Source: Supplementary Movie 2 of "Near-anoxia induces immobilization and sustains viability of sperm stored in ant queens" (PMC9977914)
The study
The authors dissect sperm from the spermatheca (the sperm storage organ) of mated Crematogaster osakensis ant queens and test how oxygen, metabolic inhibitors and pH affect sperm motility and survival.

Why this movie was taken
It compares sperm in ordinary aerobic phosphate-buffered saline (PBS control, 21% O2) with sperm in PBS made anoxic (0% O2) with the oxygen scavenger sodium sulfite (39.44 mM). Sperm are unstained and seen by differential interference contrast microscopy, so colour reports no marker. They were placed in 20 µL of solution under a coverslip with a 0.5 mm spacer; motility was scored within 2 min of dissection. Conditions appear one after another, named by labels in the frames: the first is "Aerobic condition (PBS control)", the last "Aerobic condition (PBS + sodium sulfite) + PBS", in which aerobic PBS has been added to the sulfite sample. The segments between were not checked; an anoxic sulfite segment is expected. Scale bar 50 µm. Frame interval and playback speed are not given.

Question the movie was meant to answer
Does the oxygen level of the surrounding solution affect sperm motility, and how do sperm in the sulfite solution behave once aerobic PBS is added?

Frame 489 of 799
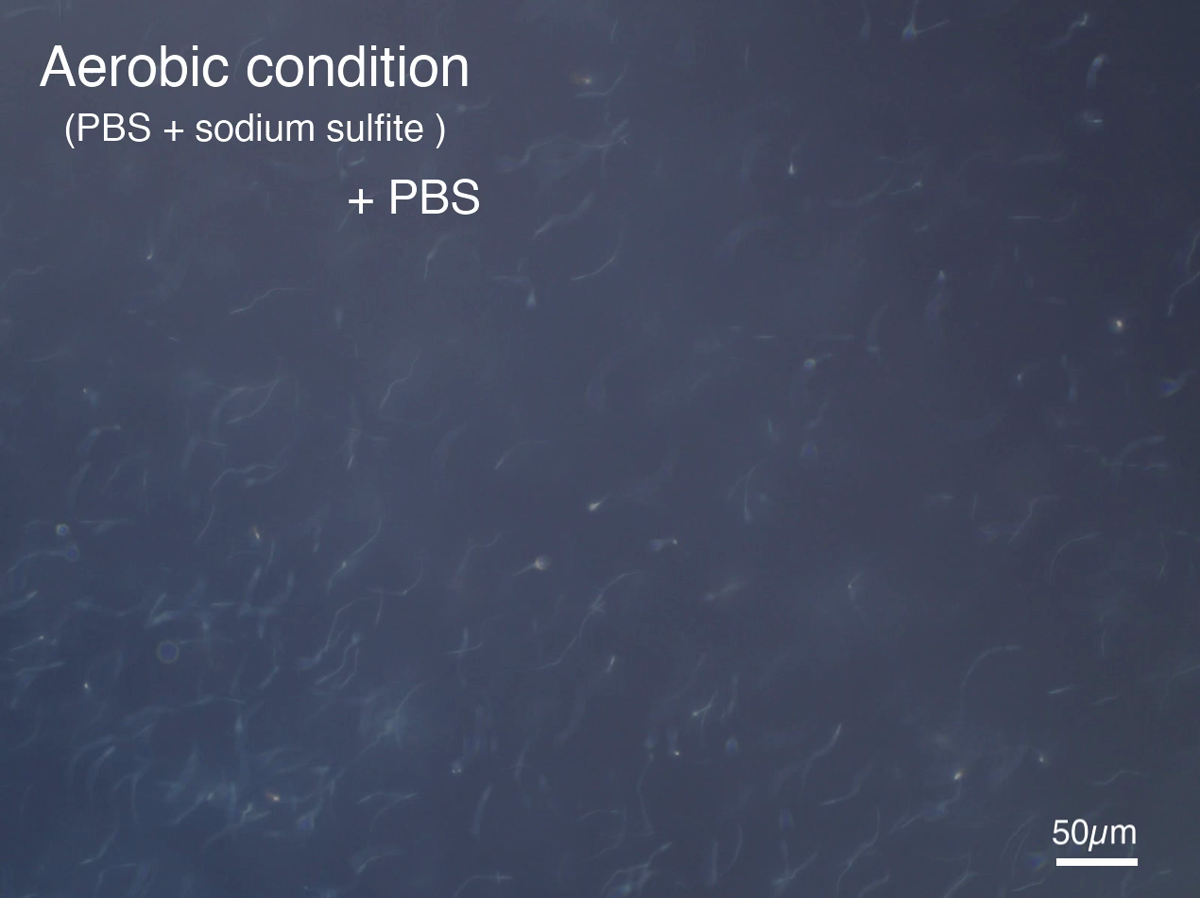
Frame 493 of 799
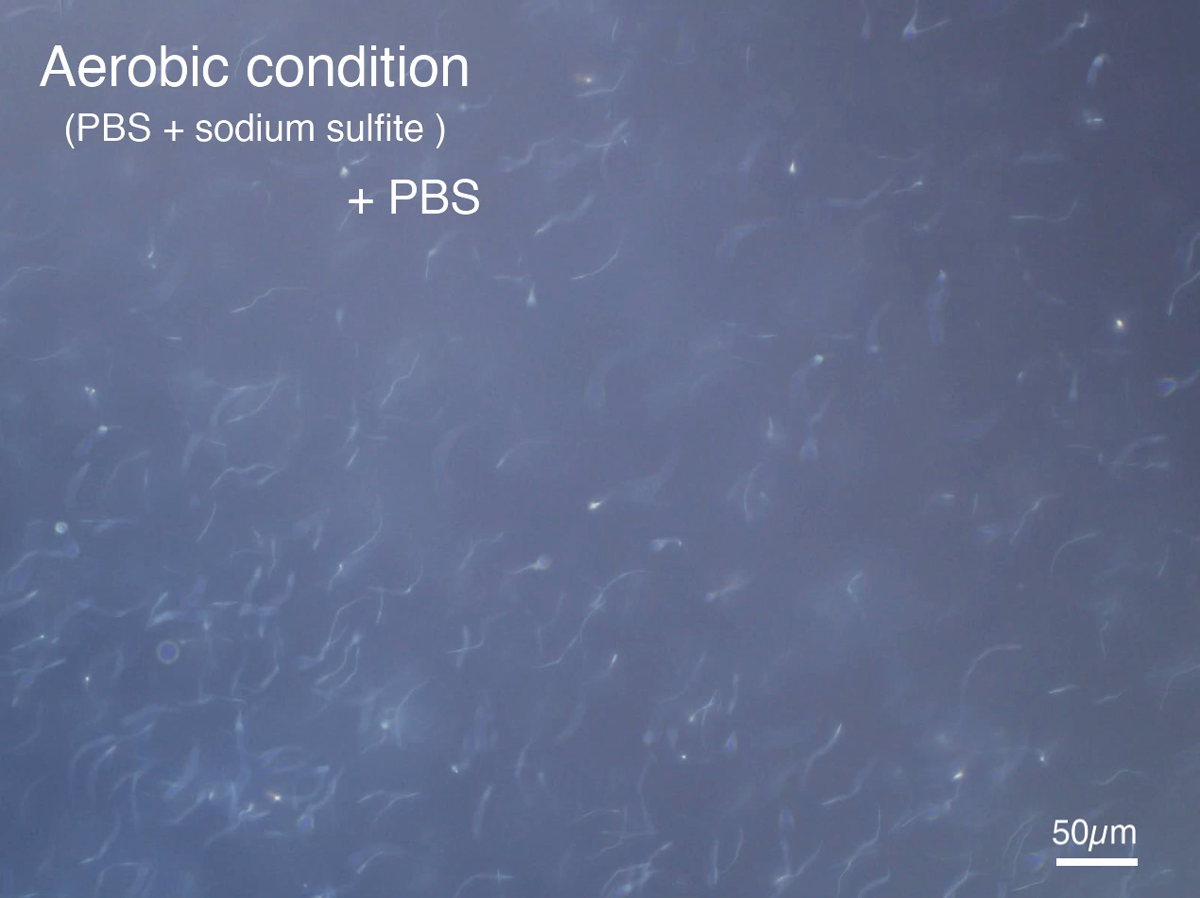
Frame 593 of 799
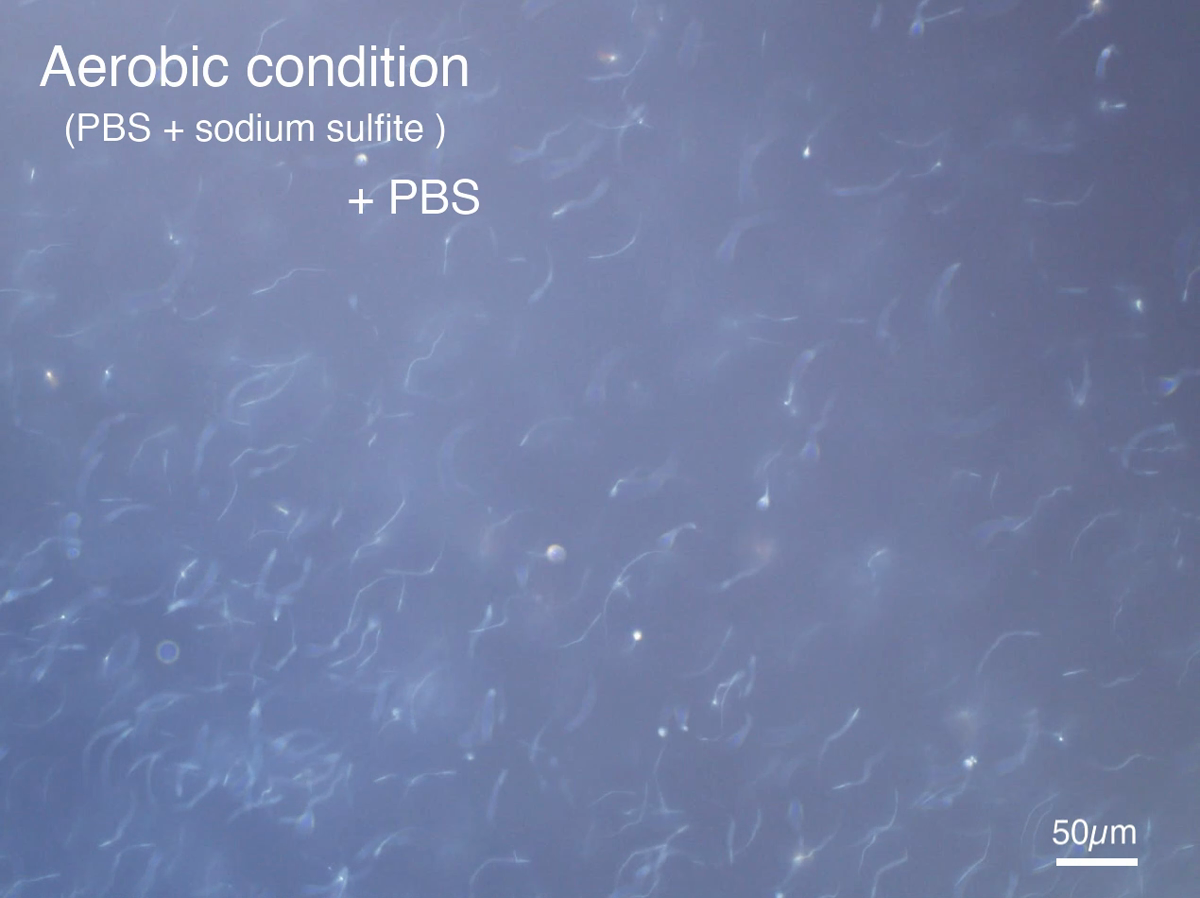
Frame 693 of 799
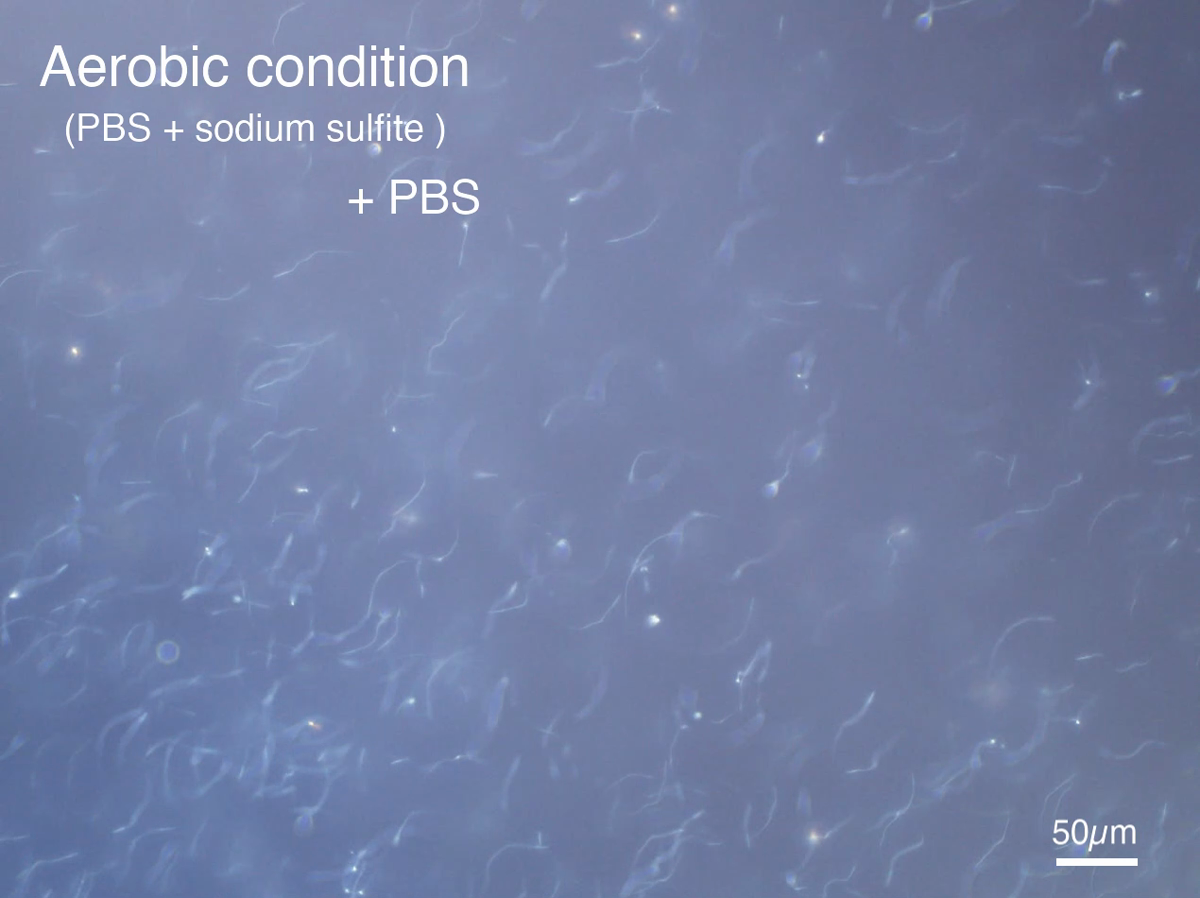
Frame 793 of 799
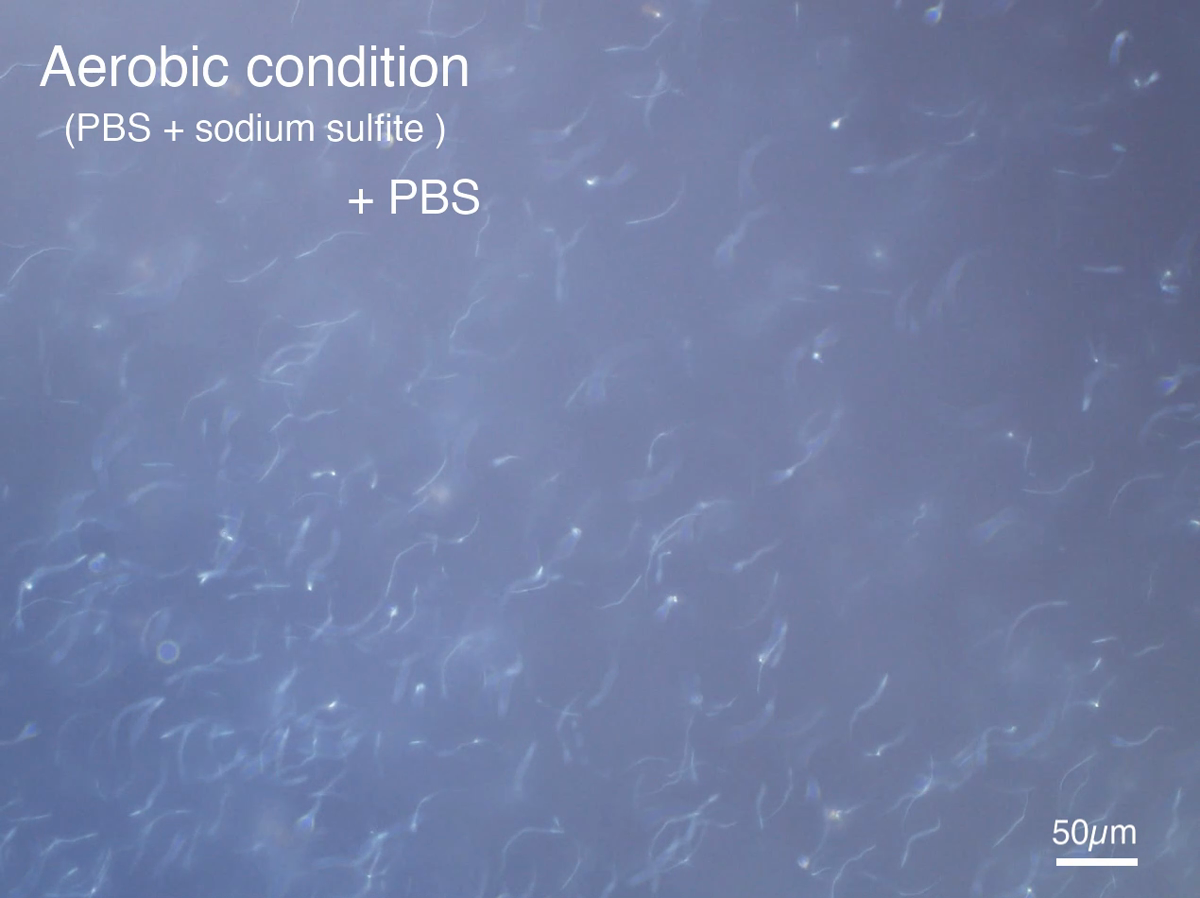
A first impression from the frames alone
After aerobic PBS many tails become broad translucent ribbons or fans, a shape almost absent in anoxia, probably the exposure-averaged envelope of a fast beat. Seen: anoxic tails are thin, sharp lines. After aerobic PBS many tails are pale bands several times wider, some fan- or cone-shaped, and they keep that width across sheets many frames apart. Thin, sharp tails persist beside them, so a change of focus for the whole field does not explain it. Several ribbons are already visible at 489, before the fade-in ends. Inference: a flagellum beating several times within one exposure would leave such a steady ribbon. If so, the true beat is faster than the frame rate shows, beating was under way when the clip became readable, and the 10-30 frame cycles are not the basic beat. Ribbon width would then report beat amplitude in single still frames. Defocus of cells at other depths is the main alternative.

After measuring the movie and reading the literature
Broad sperm tails are probably out of focus
After oxygen returned, many ant sperm tails look like wide pale ribbons; their cross-profiles, and the blue centres of about one in five, fit tails lying out of focus better than the blur of a fast beat, although no focus series exists to settle it.

Ant sperm stop moving without oxygen and swim again when aerobic buffer is added. In the re-aerated clip many tails look like pale ribbons or fans. The first reader took these as tails beating several times per exposure, so that the slow bending seen is not the true beat and ribbon width measures amplitude. The test that would settle this, refocusing or short exposure, cannot be run on this movie.

The ribbons are there. Wide segments make up 93 of 246 in the re-aerated clip and 20 of 135 in the anoxic one. But they are just as uncommon in the aerobic control (13 of 94) and in Movie 3 after 2 h of anoxia plus PBS (4 of 27), where sperm also move. Sharp tails themselves move: 33 of 80 re-aerated, 31 of 63 control and 16 of 20 Movie 3, against 5 of 91 in anoxia. So a moving tail need not be a ribbon, and the excess belongs to one clip.

The profile of the ribbons fits defocus. Their centre is brighter than their shoulders by a median factor of 1.29. Blurring 80 sharp tails of the same frames gives 1.28-1.29 for a defocus disc, but only 1.01-1.12 for a sinusoidal beat. Bands with two bright edges, the pattern the first reader asked for, number 2 of 93. My filter discards the most deeply split bands, and a uniform sweep gives 1.25-1.27, so this is evidence rather than proof.

Colour adds support for a minority. Blue centres, as in three round bodies of the same field, occur in 17 of 93 wide and 0 of 80 narrow segments. A simulated beat turns none of 80 sharp tails blue. I infer a lens colour shift, which is untested, and the other 76 of 93 carry no such mark.

Three traced cells show slow cycles of 14-43 frames; one is a sharp tail only 5 px wide in each frame.

Some results lean the other way. Wide segments move more often (69 of 93) than anoxic wide ones (7 of 20) or re-aerated narrow ones (33 of 80). Only one colour is seen, although tails should lie on both sides of focus. Frame rate and exposure are unknown, so aliasing of a fast beat remains possible.

The paper reports renewed swimming, scored by eye, and I found no ribbons or beat rate in it (Figs 2, 3, 5-7). Width as a sign of depth is established in sperm analysis. I judge the ribbons mainly a focus artefact, about 75% likely; their width should not be read as beat amplitude.

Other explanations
1. Exposure-averaged fast beat (first reader): about 15% as main cause. For: wide segments move in 69 of 93 cases; the re-aerated clip has more of them; a non-sinusoidal sweep gives profiles like the real ones (1.25-1.27). Against: sinusoidal beat predicts 1.01-1.12 and 3-22 of 80 double-edged, against 1.29 and 2 of 93 seen; 17 blue centres; few wide tails in two other motile samples.
2. Changed focus or DIC setting, or cells spread through a deeper drop, for the whole clip: not exclusive of defocus and likely contributes (weaker relief; n=1 clip). The whole-clip focus change alone cannot explain sharp and broad tails side by side.
3. Overlapping tails: about 7%. They inflate automated widths and may make part of the 93; isolated ribbons A and B are smooth bands.
4. Swollen or coiled tails after sulfite or dilution: about 3%. Width changes along single cells (by eye). Fig. 7b,c shows fluorescently stained cells and no ribbons, but is not the same treatment.

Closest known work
Nearest: PMC6357160 (SpermQ; opened, passages). Flagella farther from focus look wider and less sharp, and width serves as an uncalibrated, unsigned relative z-position. Same: width from depth. Differs: mouse and human sperm. Nothing new is left except that ribbons in this ant movie probably show the same effect.
PMC4354980 (opened, passages): long exposures give unclear mouse flagella, about 2 ms gives sharp ones. This is the known basis of the rival.
PMC6023239 (abstract only): mouse flagella move out of plane nearly as much as in plane.
PMC5238380 (abstract only): honeybee sperm and low spermathecal oxygen; nothing on tail shape in the abstract.

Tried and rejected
First width script swollen by overlaps. Looser hue-width correlation only 0.10, 0.31 after cleaner selection; replaced by counts per segment. Blue/red width ratio was not diagnostic: <0.85 in 15 and >1.15 in 13 of 93 wide. Red double-edged in 10 of 93 against blue in 1 of 93, so the blue-dome/red-rim pattern of ribbons A and B is a minority pattern. Flicker against width flat above 6 px. Whole-field spectra dominated by drift. Script crash rerun; two sharp traces missed their tails and were dropped. Time-mean control beside ribbon B contaminated by B. Supposed refocusing at (495,800) was a tail drifting past another blur, not used.

